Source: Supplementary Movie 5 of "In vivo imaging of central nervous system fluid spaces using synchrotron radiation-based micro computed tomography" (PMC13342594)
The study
The authors develop fast synchrotron X-ray micro-CT of the whole head of living, anaesthetised mice, to image cerebrospinal fluid spaces, the spread of contrast agent and tissue motion.

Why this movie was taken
It tests whether tissue motion can be followed through the heartbeat. A 12-week-old male C57BL/6J mouse, not artificially ventilated, was scanned for 10 min with ECG recording; barium contrast agent had been injected into a lateral brain ventricle. Projections from many heartbeats were sorted by delay after the ECG R-peak into 10 ms bins, and each bin was reconstructed separately. Each frame is therefore one cardiac phase pooled over many beats, not a single instant. One coronal slice is shown, in a region outside the brain: the nasopharynx, with the basisphenoid bone above and the tympanic bullae to the sides. The soft palate below is not visible. Grey level reflects X-ray attenuation (brighter is higher); noise and streak artefacts are present. Printed times run from 10 to 190 ms, 10 ms per frame, shown at 1/25 speed. Voxel size 6.3 µm; scale bar 1 mm.

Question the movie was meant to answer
Does any structure in this slice change shape or position with cardiac phase, and if so, where and when?

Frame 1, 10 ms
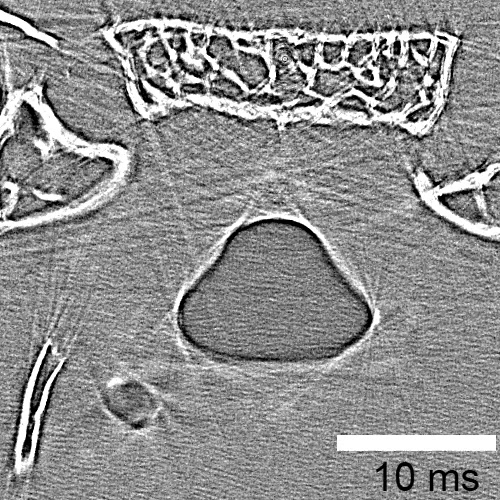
The nasopharynx is the air passage carrying breath from the nose toward the larynx. Here it is open, a low-attenuation rounded triangle about 1.2 mm wide, with mucosa and muscle around it. The trabeculated basisphenoid roofs the region and the bullae lie to either side, giving rigid landmarks. Two thin bony plates lateral and ventral to the airway are probably part of the mandible. Between them and the airway sits a small oval body with a dense, uneven rim and a less attenuating core; I cannot identify it from one slice.

Each heartbeat sends a pressure pulse into the arteries of the head. It could widen vessels, displace soft tissue or deform a compliant airway wall, while bone should move only if the whole head does. Sorting by R-peak delay tests this; breathing is not sorted for, so its motion should largely blur or average out unless it is linked to the beat.

At 10 ms the ventricles have just been electrically activated, and in mice ejection is probably only beginning, so the head should be close to its end-diastolic state. The sharp outlines of airway and bone suggest both held nearly the same position across the pooled beats. This frame is the baseline; motion cannot yet be judged.

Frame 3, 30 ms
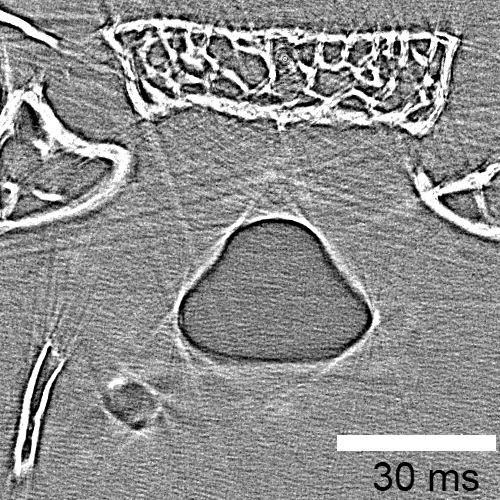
Motion has begun in the jaw and in the nasopharynx. The left ventricle is probably ejecting by now, and the arterial pulse, which travels a few metres per second in mouse arteries, may already have reached the head. At 20 ms the tissue has hardly left its 10 ms position, but by 30 ms the presumed mandibular plates lie about 7 µm more ventral, just over one voxel, and the dense cap of the neighbouring oval body has moved ventrally by a similar amount.

The nasopharynx shares in this. Its floor is about 4 µm more ventral and its sloping side walls have moved inward, narrowing the upper lumen by about 8 µm, while its roof stays level. Side walls that slope outward toward the floor would do exactly this if they were carried ventrally with it.

The basisphenoid stays within a tenth of a voxel and the bullae within about the same, so the skull is not being displaced. The parts that yield are those hung from the skull by a joint, muscle and soft tissue; the roof, close under the bone, does not. The shifts are small, but they agree in direction across separate structures, which favours real motion over noise.

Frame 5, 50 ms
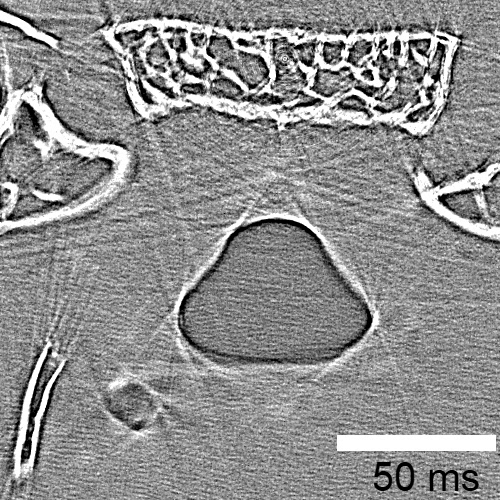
The ventral shift grows in both the jaw and the airway wall, roughly doubling from 30 to 50 ms. The presumed mandibular plates now lie about 15 µm more ventral than at 10 ms, two to three voxels, having moved at about half a millimetre per second. The bone joining them ventrally fades steadily through these phases, and small dense spots appear between their upper ends. Such altered cross-sections suggest that the jaw moves partly through the slice as well as within it. The dense cap of the oval body moves about twice as far as its ventral rim and spreads as it goes, so this body also changes section or shape.

The floor of the nasopharynx has descended about 10 µm and its upper lumen is about 17 µm narrower from side to side, while the roof has not moved. The airway is therefore changing shape, with its lower part carried ventrally away from an anchored roof; an evenly dilating lumen would push all walls outward. The floor edge also looks smeared, probably because its position differs among the pooled beats.

The skull base stays fixed. A pulse-driven push on the jaw and pharyngeal tissue is a probable cause, and recoil of the body transmitted through the neck is another; the frames do not report either force.

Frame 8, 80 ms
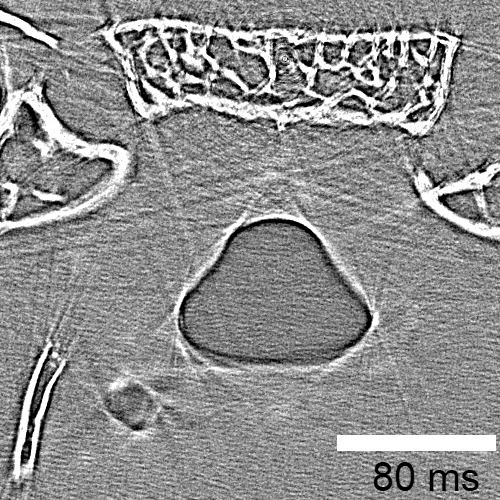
The jaw and the airway floor reach their furthest ventral position at about 70 to 80 ms. Motion continues from 50 ms but slows: the presumed mandibular plates go from about 15 to 22 µm below their 10 ms level, and most of that is covered by 70 ms. The bone joining them ventrally is at its faintest and the dense spots between their upper ends are clearest, so the section through the jaw is also at its most altered. The cap of the oval body lies about 20 µm more ventral, with its ventral rim lagging at about 9 µm.

The floor of the nasopharynx is now about 15 µm lower, in an airway about 0.93 mm tall, and the upper lumen about 20 µm narrower. The roof is unmoved, so the airway is slightly deeper and more drawn in at the sides; its section changes by only about 1%, which a smeared floor makes uncertain. For air flow this is trivial, but it shows that the airway wall moves together with the jaw.

In anaesthetised mice, ejection has usually ended or is ending by this delay. If the pulse drives the motion, the tissue therefore lags the heart, as loosely held, damped tissue would. The basisphenoid does not move and the bullae shift by less than half a voxel.

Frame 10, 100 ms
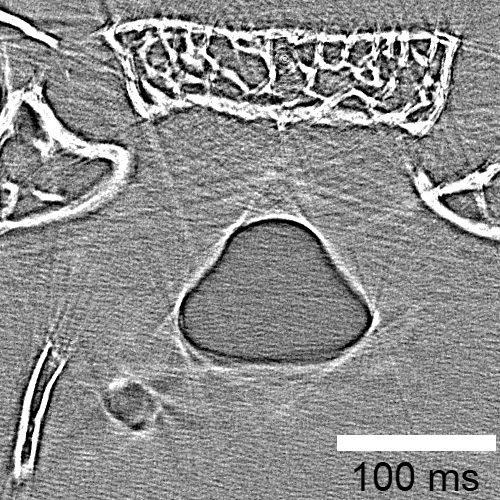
The jaw and the airway floor have begun to return. From 80 to 100 ms the presumed mandibular plates move back dorsally from about 22 to 19 µm below their 10 ms level, the bone joining them ventrally regains density, and the cap of the oval body rises by about 4 µm. The dense spots between the plates' upper ends weaken, so the section through the jaw is also reverting.

The nasopharynx reverses with them. Its floor rises from about 15 to 12 µm below the 10 ms level, and the narrowing of its upper lumen eases from about 20 to 14 µm. The shared reversal in jaw, oval body and airway wall makes noise or streaks an unlikely cause, although each single step is less than a voxel.

The ventricles are probably in early diastole, so the return fits tissue recoiling once a push has faded. Elastic muscle, ligament and mucosa could supply the recoil. The skull base stays fixed.

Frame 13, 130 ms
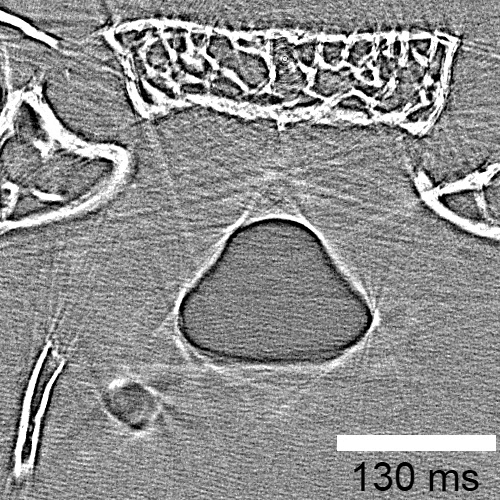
The return continues but slows. From 100 to 130 ms, while the ventricles are probably filling, the presumed mandibular plates recover only about 3 µm more and still lie about 16 µm ventral of their 10 ms position. The bone joining them ventrally grows a little denser and the second dense spot between their upper ends is largely lost, so the jaw's section is reverting along with its position. The cap of the oval body also creeps back, by about 4 µm.

The nasopharyngeal floor stays about 10 µm below its 10 ms level after a rise of only a micrometre or so, and the upper lumen is still about 11 µm narrower. The floor edge is unevenly sharp, and its parts do not all return at the same rate, so the small change in level is less secure than the lateral walls' slow relaxation.

A quick first recoil followed by a slow creep is what viscoelastic soft tissue would show after a brief push, though a slowly falling vascular volume could give the same curve. The roof of the airway and the basisphenoid remain in place.

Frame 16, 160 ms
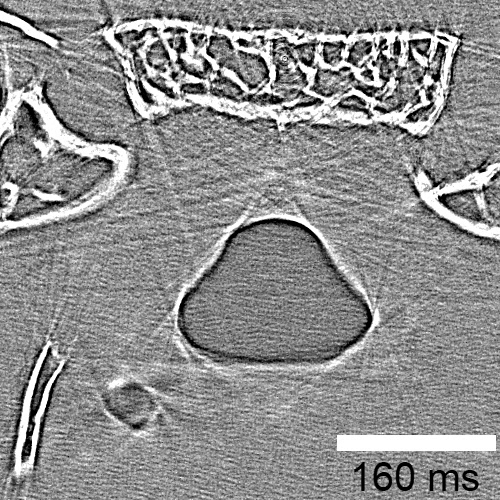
The jaw and oval body keep creeping back toward their 10 ms positions in what is probably late diastole. From 130 to 160 ms the presumed mandibular plates recover another 3 µm or so, leaving them about 13 µm ventral, and the bone joining them ventrally regains a little more density. The cap of the oval body is now about 10 µm ventral, half its greatest shift.

The nasopharynx changes least in this interval. Its floor remains about 9 µm low and its upper lumen about 10 µm narrower than at 10 ms, with differences from 130 ms at the limit of what the slice can show. Its roof and the skull base stay fixed.

The altered state is thus neither a plateau nor a new resting position, because jaw and oval body have moved steadily in the return direction since about 80 ms. The slow pace supports gradual relaxation of soft tissue. No second ventral push appears, which suggests that the pooled beats have not yet reached the next ejection.

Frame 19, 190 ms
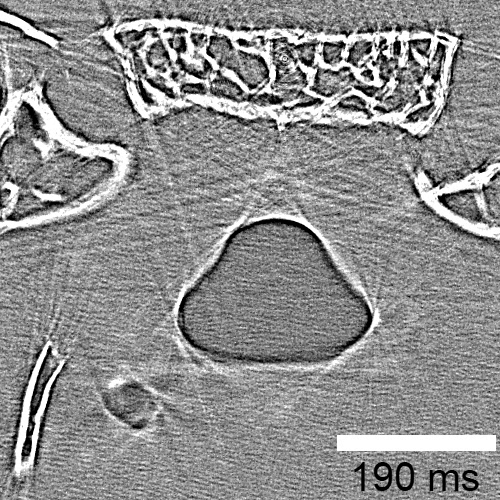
The jaw region and airway end the sampled cycle on the way back, but not fully returned. From 160 to 190 ms the presumed mandibular plates recover about 4 µm more, leaving them about 9 µm ventral of their 10 ms position, a little under half of the peak shift. The bone joining them ventrally is nearly as dense as at the start, and the oval body as a whole is within about a voxel of its starting place. The nasopharyngeal floor is still about 7 µm low and its upper lumen about 8 µm narrower.

The cycle therefore nearly closes. The remainder may be recovered between 190 ms and the next R-peak, if beats are longer than this; the absence of a renewed ventral push supports that. Such beats would be slower than about 315 per minute, well below the 460 to 490 per minute recorded in mice under isoflurane (PMC4858227), but this mouse's rate is not shown. Late bins that pool only the longer beats, or another breathing state, could also leave an offset.

The roof of the nasopharynx and the basisphenoid stayed within about a fifth of a voxel throughout, and the bullae within half a voxel. The motion belongs to the jaw, the oval body and the lower airway wall: a rise from 20 to about 80 ms, then a slower return.

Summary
The heart sends a pressure pulse into the head's arteries with each beat, and soft or loosely suspended tissue could yield to it while the skull base stays rigid. The basisphenoid and the airway roof held position within about a fifth of a voxel from 10 to 190 ms, and the bullae within half a voxel, so the head as a whole did not move.

The nasopharynx changed shape with cardiac phase. From 20 ms its floor descended, reaching about 15 µm at 80 ms, and its sloping side walls moved inward, narrowing the upper lumen by about 20 µm. The section changed by only about 1%, so the airway was drawn ventrally more than it was dilated.

The presumed mandible and the oval body beside it moved with the airway. The plates reached about 22 µm ventral of their 10 ms position at 70 to 80 ms, their ventral bridge faded and the body's dense cap shifted and spread. All three then returned, faster up to about 110 ms and slowly afterwards. At 190 ms the plates kept a little under half of their peak shift and the airway floor about half.

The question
Yes. The lower nasopharyngeal wall, the presumed mandible and the oval body shift ventrally, mostly between 20 and 70 ms, peak at 70 to 80 ms and return gradually to 190 ms. The 10, 50 and 80 ms frames show the outward phase, and the 100, 130 and 190 ms frames the return. The airway roof and basisphenoid show no resolved motion.

The airway shifts are only one to three voxels, easily lost among the streaks by eye, but they agree across separate stretches of wall. The floor is the least certain part, because its edge is smeared and uneven.

One slice cannot give the full direction of motion, and movement of the jaw or a tapering airway through the slice could contribute. Without the ECG and breathing traces the cause remains unproven. Soft palate motion cannot be judged.

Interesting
First, the jaw and lower airway wall move together while the skull base and airway roof do not. The pulse may push the jaw and pharyngeal tissue, body recoil may reach them through the neck, or breathing locked to the beat may do so. I am confident of the shift, but not of its cause. Sorting the same projections by both breathing and heartbeat, then tracking bone and airway wall in three dimensions, would separate these.

Second, the rise takes about 50 to 60 ms and peaks when ejection has probably ended, while the return is slower and incomplete at 190 ms. This could reflect damped, viscoelastic tissue, a beat longer than 190 ms, or late bins containing only the longer beats. Confidence in the time course is high, in its explanation low to moderate. Reconstructing only beats of similar length, through to the next R-peak, would test it.

Third, the cap of the oval body moves about twice as far as its ventral rim, so the body changes section or shape while it is carried along, suggesting mechanical coupling to the jaw. Its dense rim and less attenuating core could be thin bone or calcified cartilage, perhaps of the hyoid apparatus, but this is a guess. Following it through adjacent slices, then histology, would identify it.

